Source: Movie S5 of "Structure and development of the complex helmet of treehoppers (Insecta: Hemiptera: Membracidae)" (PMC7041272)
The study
The authors examine the structure of the treehopper helmet, an enlarged pronotum (dorsal plate of the first thoracic segment) carried by the adult, and how it develops during the final nymphal instar. The main species is Antianthe expansa, studied with micro-CT, scanning electron microscopy and paraffin sections; moults of several species were also filmed.

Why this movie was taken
It is one of five movies of the imaginal moult (nymph to adult), each of a different treehopper. This one shows Poppea capricornis. Late final-instar nymphs were collected in Costa Rica and filmed indoors with a hand-held digital video camera. It is ordinary colour video in a single view, with no experimental treatment, stain or fluorescent marker; colours are natural. About 30 min of recording is compressed into 42 s, roughly 43 times real speed. There is no printed clock or scale bar, and the scale is not given.

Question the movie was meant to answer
What happens to the outer form of the animal, and of the helmet in particular, during the moult to adult, and over what time?

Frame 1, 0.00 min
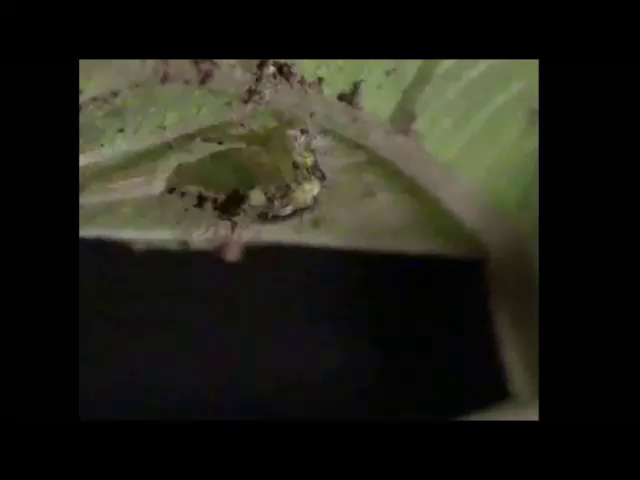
The animal is a final-instar *Poppea capricornis* nymph, a sap-feeding treehopper replacing its whole cuticle. Its epidermis is a single cell layer that has detached from the nymphal cuticle (apolysis) and secreted the adult one beneath it. In the related *Antianthe*, the epidermis of the future helmet forms during this instar as a much-folded sheet packed inside the smaller nymphal pronotum; *Poppea* probably does the same. In insects generally, falling ecdysteroid levels release peptide hormones that drive the moult. Muscle contraction, swallowed air and haemolymph pressure then split the old cuticle along the dorsal midline and unfold the soft new one, before sclerotization fixes its shape. The movie therefore asks how much of the helmet's final form appears by expansion in these minutes, rather than by growth.

At the start, ecdysis has probably just begun. The insect is settled on the leaf beside a major vein, a hold that would anchor the old skin while the adult pulls free. A green mass, probably the abdomen, shows through the thin old skin, whose margin carries dark spots and spines, so most of the body is still inside. At the other end a pale yellowish surface stands out in two patches between dark-marked edges. It is most likely new pronotal cuticle showing through a split, although nymphal pattern cannot be excluded from one frame. No expanded helmet or wings can be recognized.

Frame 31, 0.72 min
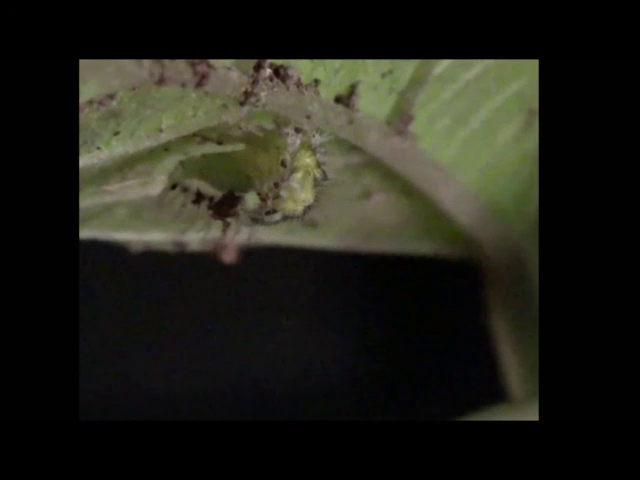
The adult is now emerging: its soft, pale thorax is pushing out of the nymphal skin. Two separate pale areas have enlarged and joined into one continuous, bulging body, while less of the dark-marked old skin covers it, mainly at the lower end. The leaf occupies the same place at the start and end of the step, so this is not camera movement; one brief jolt of the whole scene at about 0.6 min is.

The exposure advances steadily over about 40 s, which fits sustained haemolymph pressure, probably helped by abdominal contractions and swallowed air, widening a split in cuticle already thinned by moulting fluid. Growth by cell division would be far too slow. The pale colour fits cuticle that is not yet tanned and so can still stretch. The exposed surface is lumpy and wrinkled, and fine bristles rise from its free edge and move with it, so they belong to the new cuticle. This is most likely the folded pronotum, the future helmet, but neither its projections nor the wings can be told apart yet.

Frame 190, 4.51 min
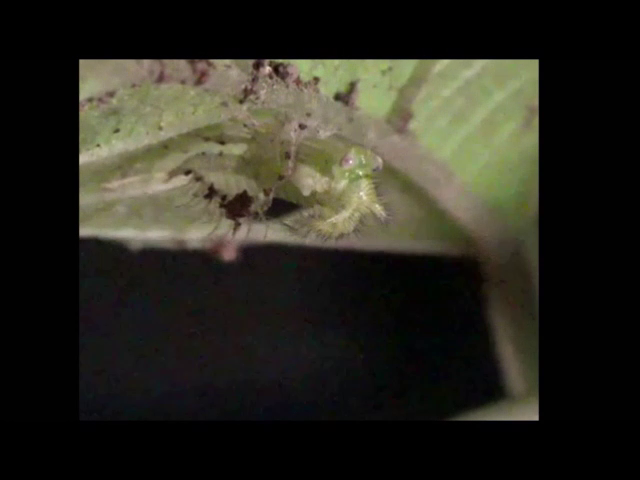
The adult is drawing its head and front thorax out of the nymphal skin, arching away while the dark-marked old cuticle stays fixed to the leaf. The bristly, yellowish pronotum leads. A glossy green head then clears the old skin, with an eye recognizable by about 2.6 min, and from about 3.3 min soft, pale folds appear between the body and the skin. They hang from the side of the thorax just behind the pronotum, so they are probably a crumpled forewing pad, though legs are possible. The green abdomen seen through the old skin recedes toward the split. The steady exit fits continued haemolymph pressure and muscular pumping against the anchored exuvia.

The pronotum, the future helmet, is still compact and creased. From about 2.2 min two short points stand out on it, one bristly on the far side and one pale-tipped on the near side, so they are probably the paired suprahumeral horns. A dusky, narrow, bristly part trails toward the skin behind them, probably the posterior process. There is no clear inflation into the adult's projecting shape. Getting free therefore seems to precede most of the expansion, with the untanned cuticle still folded and pliable.

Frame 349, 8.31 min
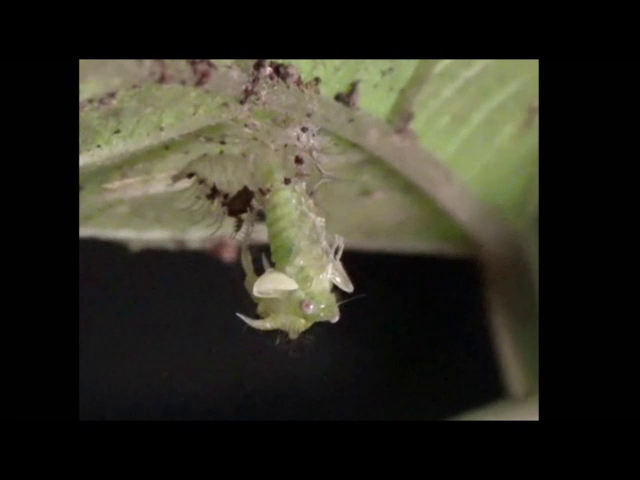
The adult frees its thorax, wings, legs and most of its abdomen, then hangs head-down from the skin with only its abdominal tip apparently still held. By about 4.9 min the pale folds have sprung clear beside the thorax as a blade-like wing. Glassy, untanned legs follow by about 6 min, and the segmented abdomen slides out as the body swings down by about 7 min, probably aided by gravity.

The helmet is now expanding. The pale-tipped point on the near side draws out into a smooth, curved horn between about 5 and 6.5 min, although the turning body exaggerates this. It pairs with the shorter-looking, bristly point in front, now swung end-on, so the two are most likely the left and right suprahumeral horns. Bristles on the horn look sparser, as expected if folded cuticle is spreading. A finger-like process with a forked tip, lying back along the abdomen, is probably the posterior helmet, still narrow and soft.

After 7 min withdrawal nearly stops while the wing broadens, which suggests haemolymph pressure is now unfolding appendages. The pause may also let the legs stiffen before they must grip.

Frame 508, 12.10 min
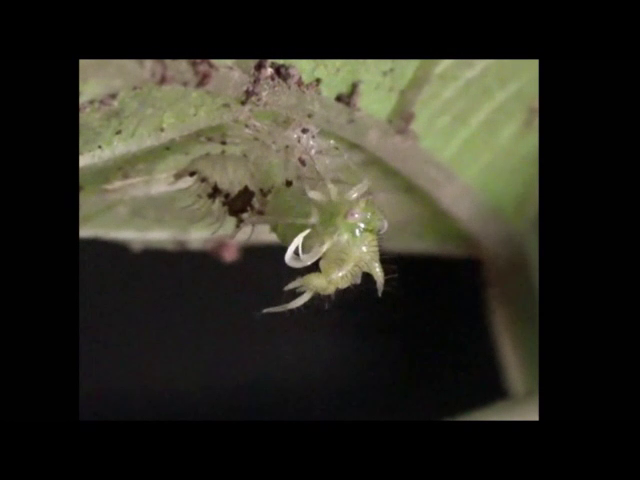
The adult hangs from its skin, then flexes upward to grip with its new legs, the step that usually lets the abdominal tip pull free. Until about 10.8 min helmet and wings barely expand, which fits a pause for the leg cuticle to stiffen, though sclerotization itself cannot be seen. The pause is not complete rest: at about 8.5, 8.8, 9.3, 10.0 and 10.4 min the legs spread or lift away from the body and the head dips for a few seconds, then both largely return. Leg and trunk muscles are therefore already working. The bouts may test the legs or help to raise body pressure, but that is a guess.

By 11.5 min the legs unfold and spread, and by 12.1 min the body has curled so that the head and legs reach the old skin, with muscle probably braced by haemolymph pressure. The abdomen still lies against the skin, so its release is not certain.

The turn separates the helmet's parts. The bristly, pointed horn near the head is the far suprahumeral horn, the long curved horn on the near side is its partner, now foreshortened across the pronotum, and the posterior process swings into view behind as a long spine with shorter prongs. The helmet remains ridged and densely bristled, and the wing is still a small, curled pad, so much expansion probably lies ahead.

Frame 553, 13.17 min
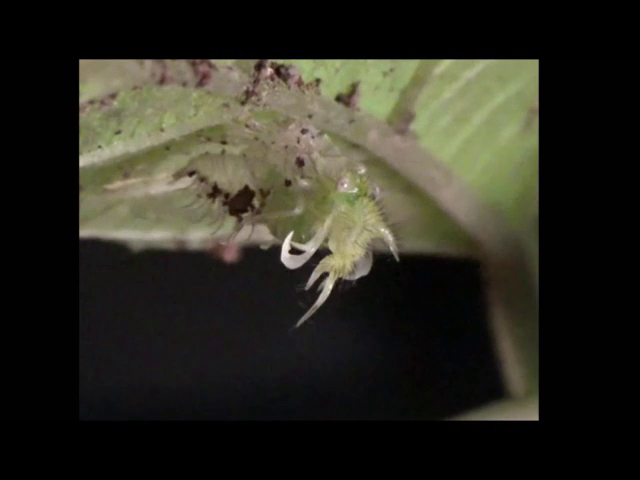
The adult completes its upward flex and seems to take hold with its legs, turning from a hanging posture to one with the head up and the helmet hanging below. Most of this happens in the first 20 s or so, as the head rises and the legs reach toward the old skin. The trunk then shifts only slowly, which suggests a foothold, although the tarsi cannot be seen. The green abdomen stays close to the skin, so its release is still uncertain.

The posterior helmet process swings to point downward, mostly with the body. Its long spine looks only slightly longer, so the turn could explain that. The spine and its shorter prongs are now clear, while dense bristles still suggest unspread cuticle.

A pale, smooth lobe appears behind the helmet and enlarges, probably the opposite wing. The near wing's curl also opens somewhat. Haemolymph pressure may be starting to spread both wings, but rotation also exposes them.

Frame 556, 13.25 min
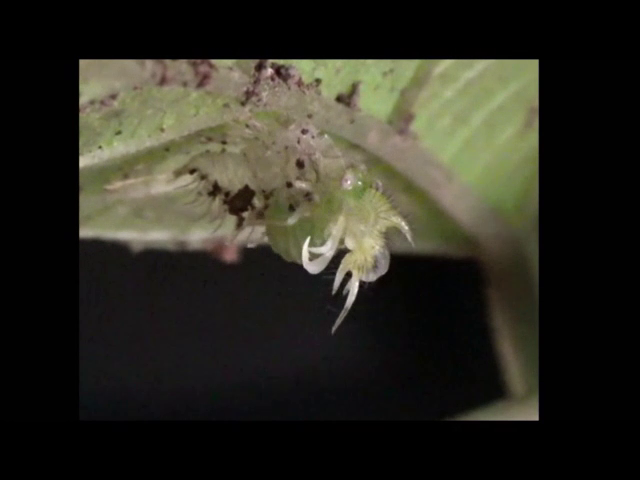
The adult lurches away from the old skin, a step or pull lasting about 5 s that is much faster than the slow shifting before it. The head, helmet and both wings move outward together while the exuvia and leaf stay put. More of the green, segmented abdomen comes into view, its rounded edge now hanging below the leaf margin, and dark marks, probably on the old skin, appear where the body had been. The abdomen is therefore swinging clear, most likely drawn by legs that now hold and by trunk muscles, although its tip is hidden and final release cannot be confirmed.

The helmet moves without reshaping. Its posterior spine swings nearer to vertical but keeps about the same length, and the suprahumeral horn turns outward with the body. The far wing looks larger mainly because rotation exposes it, while the near wing stays curled. This burst is thus locomotion rather than inflation, and it gives the soft helmet and wings free space in which to expand.

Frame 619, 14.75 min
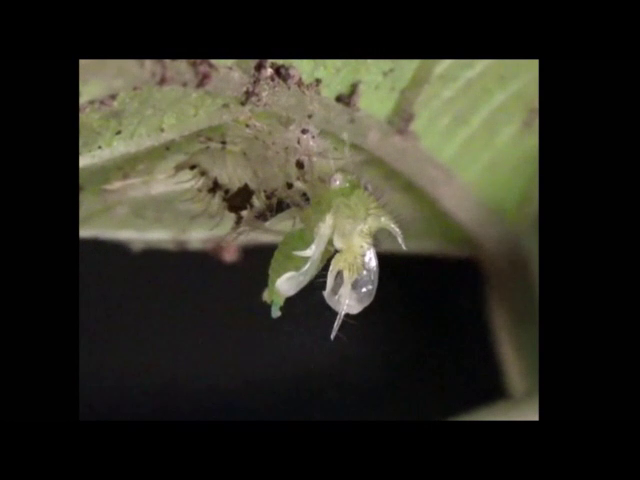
The adult frees its abdomen from the old skin, and haemolymph pressure then visibly spreads the wings. By about 13.3 min, within seconds of the lurch away from the skin, the abdomen swings down and hangs clear with its tip exposed. Ecdysis proper is therefore complete less than a quarter of an hour into the recording. A slender terminal tube, probably the anal tube, projects from it and shortens after about 14 min, which suggests retraction once withdrawal is over. A long leg, probably a hind leg, dangles below the leaf margin, then is drawn up by 14.75 min, so the legs are evidently taking over support.

The body then holds nearly still, so rotation cannot explain most of the wing change. The far wing lengthens steadily from a small lobe into a broad, glassy blade. The near wing uncurls and straightens, and a pointed lobe, perhaps the hindwing, parts from it. Haemolymph forced along the veins probably flattens the pleated membrane.

The helmet's posterior spine and suprahumeral horn barely change length, so wing expansion is outpacing the helmet here. Perhaps the helmet's spines had largely unfolded earlier, or its main inflation is still to come.

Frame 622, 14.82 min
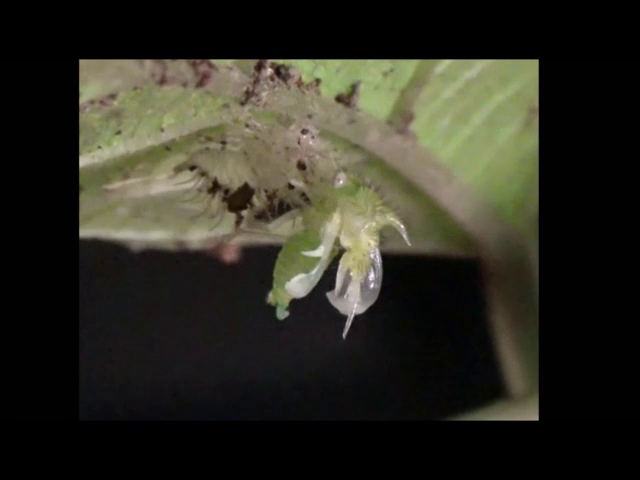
The adult makes a small postural jerk, its thorax, helmet and wings shifting away from the old skin within about 4 s while the leaf and exuvia stay put. The abdominal tip moves the same way but only returns to where it hung before, because it had jerked briefly toward the skin a few seconds earlier. Part of the shift is therefore rebound. Legs or trunk muscles resetting the animal's hold probably cause it. A slight sway of the hanging body is also possible, as the feet cannot be seen.

The helmet's posterior spine moves further than the head and crosses the far wing at a new angle, which fits a small turn of the thorax, perhaps with some flexing of the soft process. The spine looks slightly shorter for the same reason, since true shrinkage is unlikely. The suprahumeral horn keeps its form. Neither wing clearly enlarges, and the near wing's tip stays thick and folded. Haemolymph-driven expansion is therefore too slow to see over these seconds, and remains incomplete.

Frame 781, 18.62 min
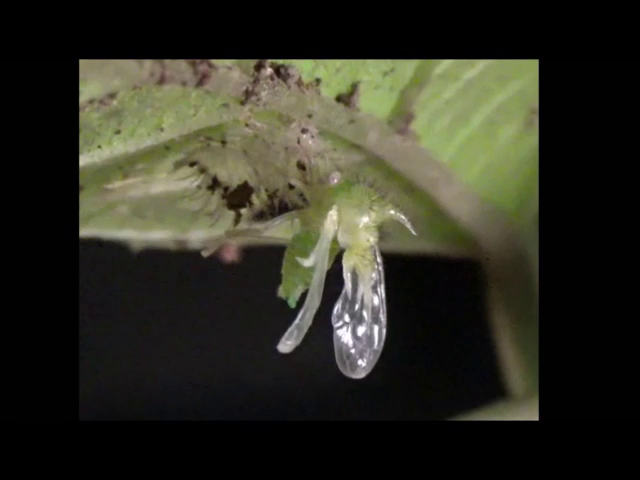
Haemolymph pressure is now driving the main expansion of the wings. The far wing roughly doubles in visible length in under 4 min, while the nearly still body rules out rotation as the main cause. The near wing straightens and lengthens too. Its thick, opaque end shrinks and the cleared blade behind it grows, so unfolding probably proceeds from base to tip as fluid forced along the veins flattens the pleats. Creases in the far wing show that spreading is unfinished.

The pointed lobe beside the near wing hardly lengthens, so if it is the hindwing, it lags behind. The abdominal tube shortens further and the abdomen looks slightly slimmer, perhaps because fluid is shifting forward, though posture could also explain this. A glassy leg, probably a hind leg, stretches back past the exuvia, apparently bracing the animal.

The suprahumeral horn barely changes. The posterior spine is overtaken by the wing tip by about 16 min and becomes hard to measure, so there is still no clear sign of major helmet inflation.

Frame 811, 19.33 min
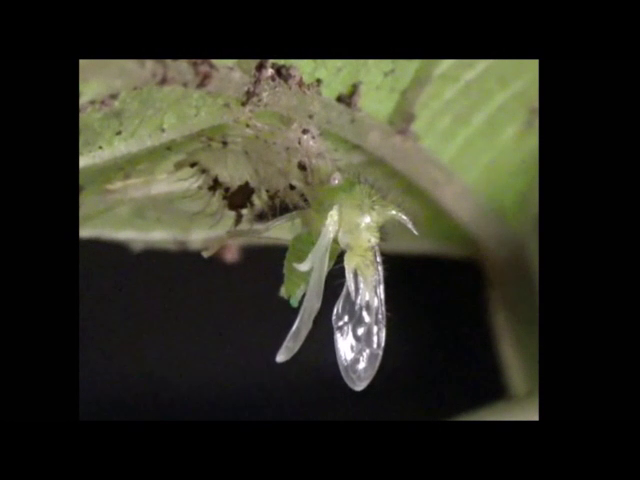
The adult's wings are still lengthening under haemolymph pressure. The far wing extends by roughly a tenth in about 43 s while the head, suprahumeral horn and exuvia hold their places, so a shift of the body explains little of it. The far wing barely widens and its tip becomes more tapered. Lengthwise unfolding therefore leads for now, and the creases that remain show that its membrane is not yet flat.

The near wing gains less length, but its blunt, opaque end thins to a narrow, translucent tip, supporting the base-to-tip unfolding proposed earlier. The pointed lobe beside it now looks broader and joined to the wing base. This strengthens the hindwing reading and suggests that it, too, has begun to fill, though more slowly.

In the helmet, one of the pale prongs lying over the far wing stands out more clearly and may be slightly longer, but movement of the wing behind it could give the same impression. The bristly base is little changed, so major helmet inflation is still not evident.

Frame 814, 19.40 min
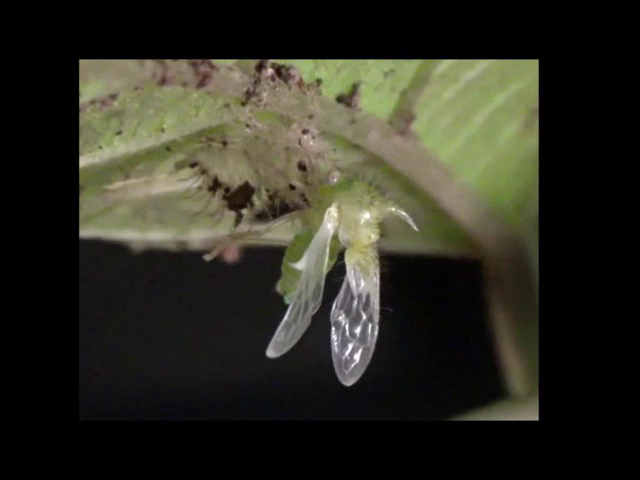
The adult shifts its posture and probably turns the near wing's face outward, so this step shows movement more than inflation. Within about 4 s the near wing changes from a narrow strip to a broader blade with lengthwise folds or veins, while its length hardly changes. That is far faster than the spreading seen so far, so rotation at the hinge or a slight roll of the thorax explains it better than a burst of haemolymph, unless the recording skips here. The abdomen and far wing also shift slightly while the leaf stays put, which favours a small body turn.

The near wing is therefore already broader than its earlier profile suggested, and the narrow tip I described last time was partly an edge-on view. Both membranes still carry creases, so expansion is unfinished.

The suprahumeral horn and bristly posterior helmet keep their form, with no visible inflation.

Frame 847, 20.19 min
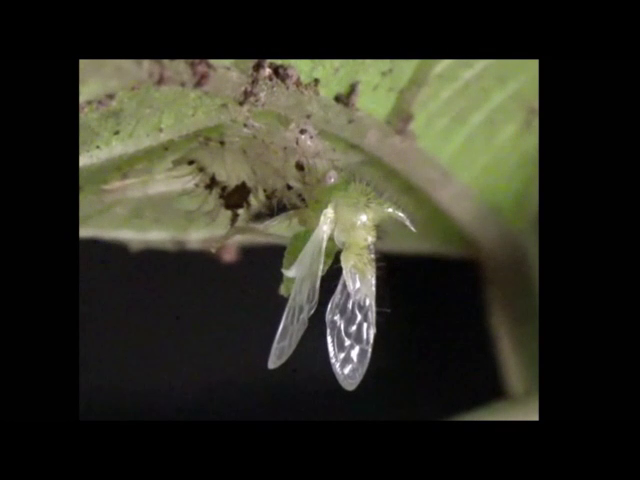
The adult keeps stretching its wings under haemolymph pressure, now slowly. The near wing gains only a few percent in length over about 47 s and the far wing little more than the body's own small shifts. The near wing's change is mainly in its membrane: the milky tip clears, and lengthwise veins or folds stand out. This fits the upper and lower cuticle layers being drawn flat as fluid fills the veins, though a slight turn could sharpen the pattern. Its broader face persists, so the change in the last note was a lasting reorientation. The pointed lobe, probably the hindwing, extends slightly, while the far wing stays crumpled.

The hind leg that braced backward is drawn up toward the leaf margin in the first few seconds, probably a new foothold. The abdominal tip is gradually raised and its small tube largely disappears, by retraction or by turning from view.

The suprahumeral horn and bristly helmet base hold their form. Stray bristles beside the far wing probably mark the posterior spine hidden along it, so its length cannot be judged.

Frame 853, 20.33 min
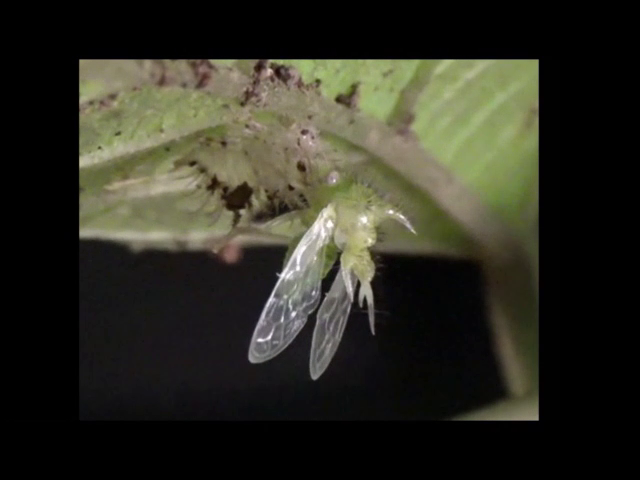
The adult swings both wings together, a fast repositioning rather than a burst of inflation. Within about 3 s the near wing turns its broad face into view at almost unchanged length, while the far wing swings inward and goes nearly edge-on, then partly opens again. The head, suprahumeral horn and exuvia hold their places, so most of the motion is probably at the soft wing hinges or in the wing-bearing thorax beneath the pronotum; muscle could drive this, but an air current pushing the limp wings is also possible. The near wing is thus much broader than its profile suggested, and the green abdomen shows through its clear membrane. Creases remain, so haemolymph has not fully flattened it, and the hindwing is still only a small tip.

The far wing's shift uncovers the posterior helmet: a long, pale spine with shorter prongs beside it, lying where stray bristles had hinted it would be. The prongs are already drawn out and slender, but the bristly base behind the thorax stays short and lumpy. This is exposure, not growth.

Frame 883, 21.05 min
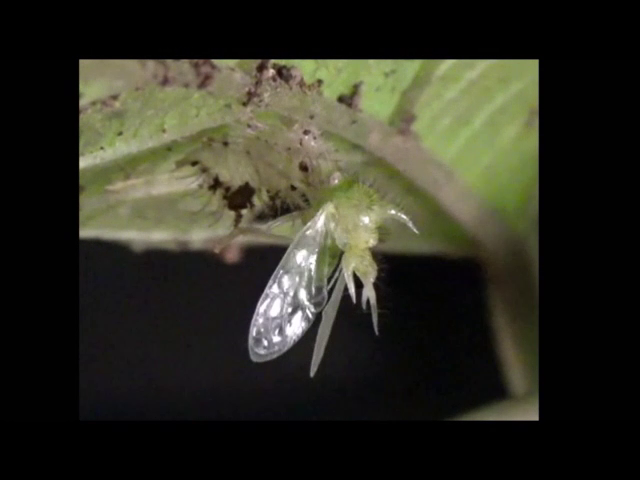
The adult pauses with its wings nearly extended, then swings them again. Until about 20.93 min both wings keep almost the same length, and their branching veins stand out as a network around clear membrane cells. Lengthwise unfolding has therefore slowed greatly, with haemolymph pressure probably now holding the blades taut.

Within the last 7 s or so, the near wing turns its broad face outward and the far wing goes nearly edge-on, while head and helmet barely move. This repeats the earlier swing, so active adjustment at the soft hinges is plausible, though an air current still could do it. The near wing now glints separately from many cells, showing that the membrane still bulges between veins. The pointed lobe disappears behind it, while a rounded, glassy lobe appears at its inner margin, perhaps hindwing or the forewing's own rear part.

The far wing's turn bares a helmet prong that had overlain it. The long spine and bristly base are unchanged, so the helmet shows no inflation.

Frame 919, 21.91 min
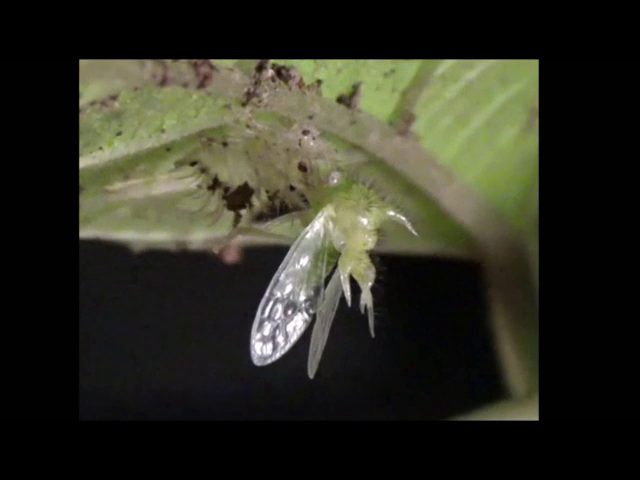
The adult settles its wings into a new resting angle and then holds almost still, so expansion has nearly stalled. Within the first 9 s or so the near wing turns slightly edgeward while the far wing opens a little, reversing part of the last swing. Both then keep their length and pose for over 40 s. The quick change and long hold fit adjustment at the soft hinges better than limp wings drifting in an air current, though a single puff is not excluded.

The near wing now shows a contrast along its length. Its basal half looks smooth enough to show the green abdomen through it, while the membrane cells in its outer half still bulge between the veins. Haemolymph or trapped fluid probably still separates the two cuticle layers there, consistent with base-to-tip flattening, although the new angle exaggerates the difference. The rounded lobe now overlaps the near wing's inner margin, leaving its identity unsettled. The far wing keeps its lengthwise folds.

The horn, posterior spine and prongs do not measurably lengthen, so the helmet is not visibly inflating.

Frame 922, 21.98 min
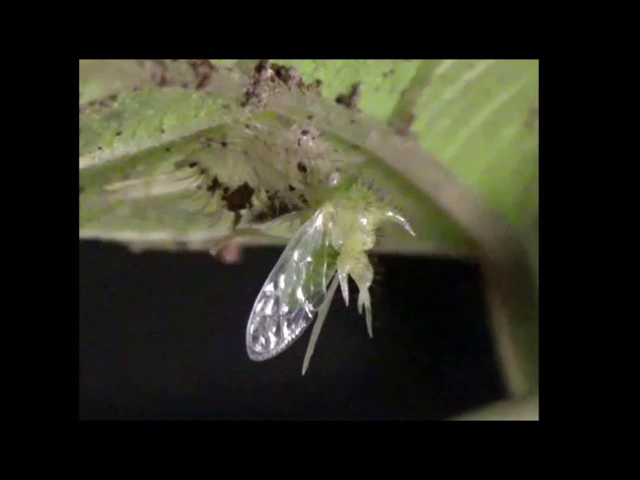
The adult swings its wings once more, again without enlarging them. Within about 4 s the near wing turns its broad face outward at almost unchanged length, while the far wing goes nearly edge-on, narrowing from a blade to a thin strip. The helmet, horn and prongs shift together only slightly, and the exuvia and leaf stay put. This is the third full swing, and with the smaller turn at 19.4 min it makes a roughly regular series at intervals of 0.8 to 0.9 min. Such spacing makes an internal motor pattern, acting at the wing hinges or in the thorax, more likely than stray air, perhaps with a small body roll. In cicadas the flight muscles are described as pumping haemolymph into the spreading wings (PMC10113369), but here the wings no longer lengthen, so the purpose is open; keeping the soft blades apart while they harden is only a guess.

The new angle shows uneven glints in the near wing's basal half too, so the smooth-base contrast I drew last time was partly a matter of view. The rounded lobe now appears as the end of a strip running back toward the wing base, which favours a shorter hindwing. The helmet does not inflate.

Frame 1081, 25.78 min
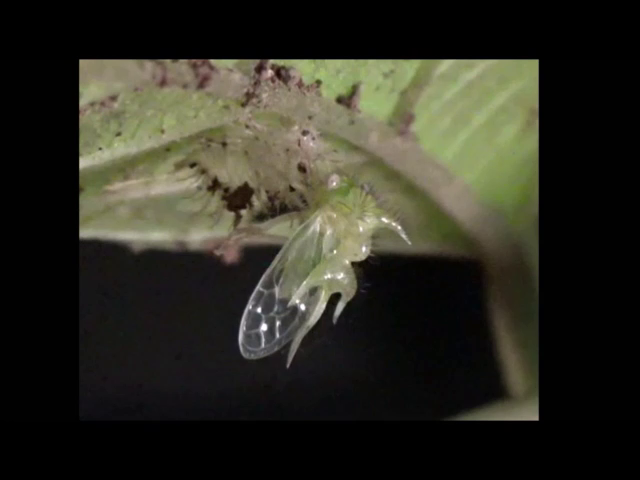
The helmet is now visibly reshaping, while the wings have almost stopped lengthening. Its posterior process swings gradually toward the abdomen and wings, mostly after about 23.5 min, while head, suprahumeral horn and near wing stay almost in place, so whole-body rotation cannot explain it. The process also rolls about its own length: between about 22.9 and 24 min the short prong on the wing side of the long spine crosses it and comes out on the other side, so the bunched prongs part into a trident whose middle prong is the posterior spine. The swollen base becomes broader, smoother and glossier, and a clear waist separates it from the front pronotum, though the roll exaggerates the change. Haemolymph pressure is probably rounding out folded, untanned cuticle and straightening its bent, twisted base. This is too fast for tissue growth, and shows that the helmet's main reshaping lags behind the wings.

The middle spine does not measurably lengthen. From about 25.4 min it lies against the edge-on far wing, and the point reaching furthest is the wing's tip. Small jerks of the whole animal continue at about 22.9, 23.6, 24.6 and 25.2 min, at much the same spacing as the wing swings.

In the near wing, glints shrink to small spots between distinct veins, consistent with the membrane flattening, though a slight tilt may contribute.

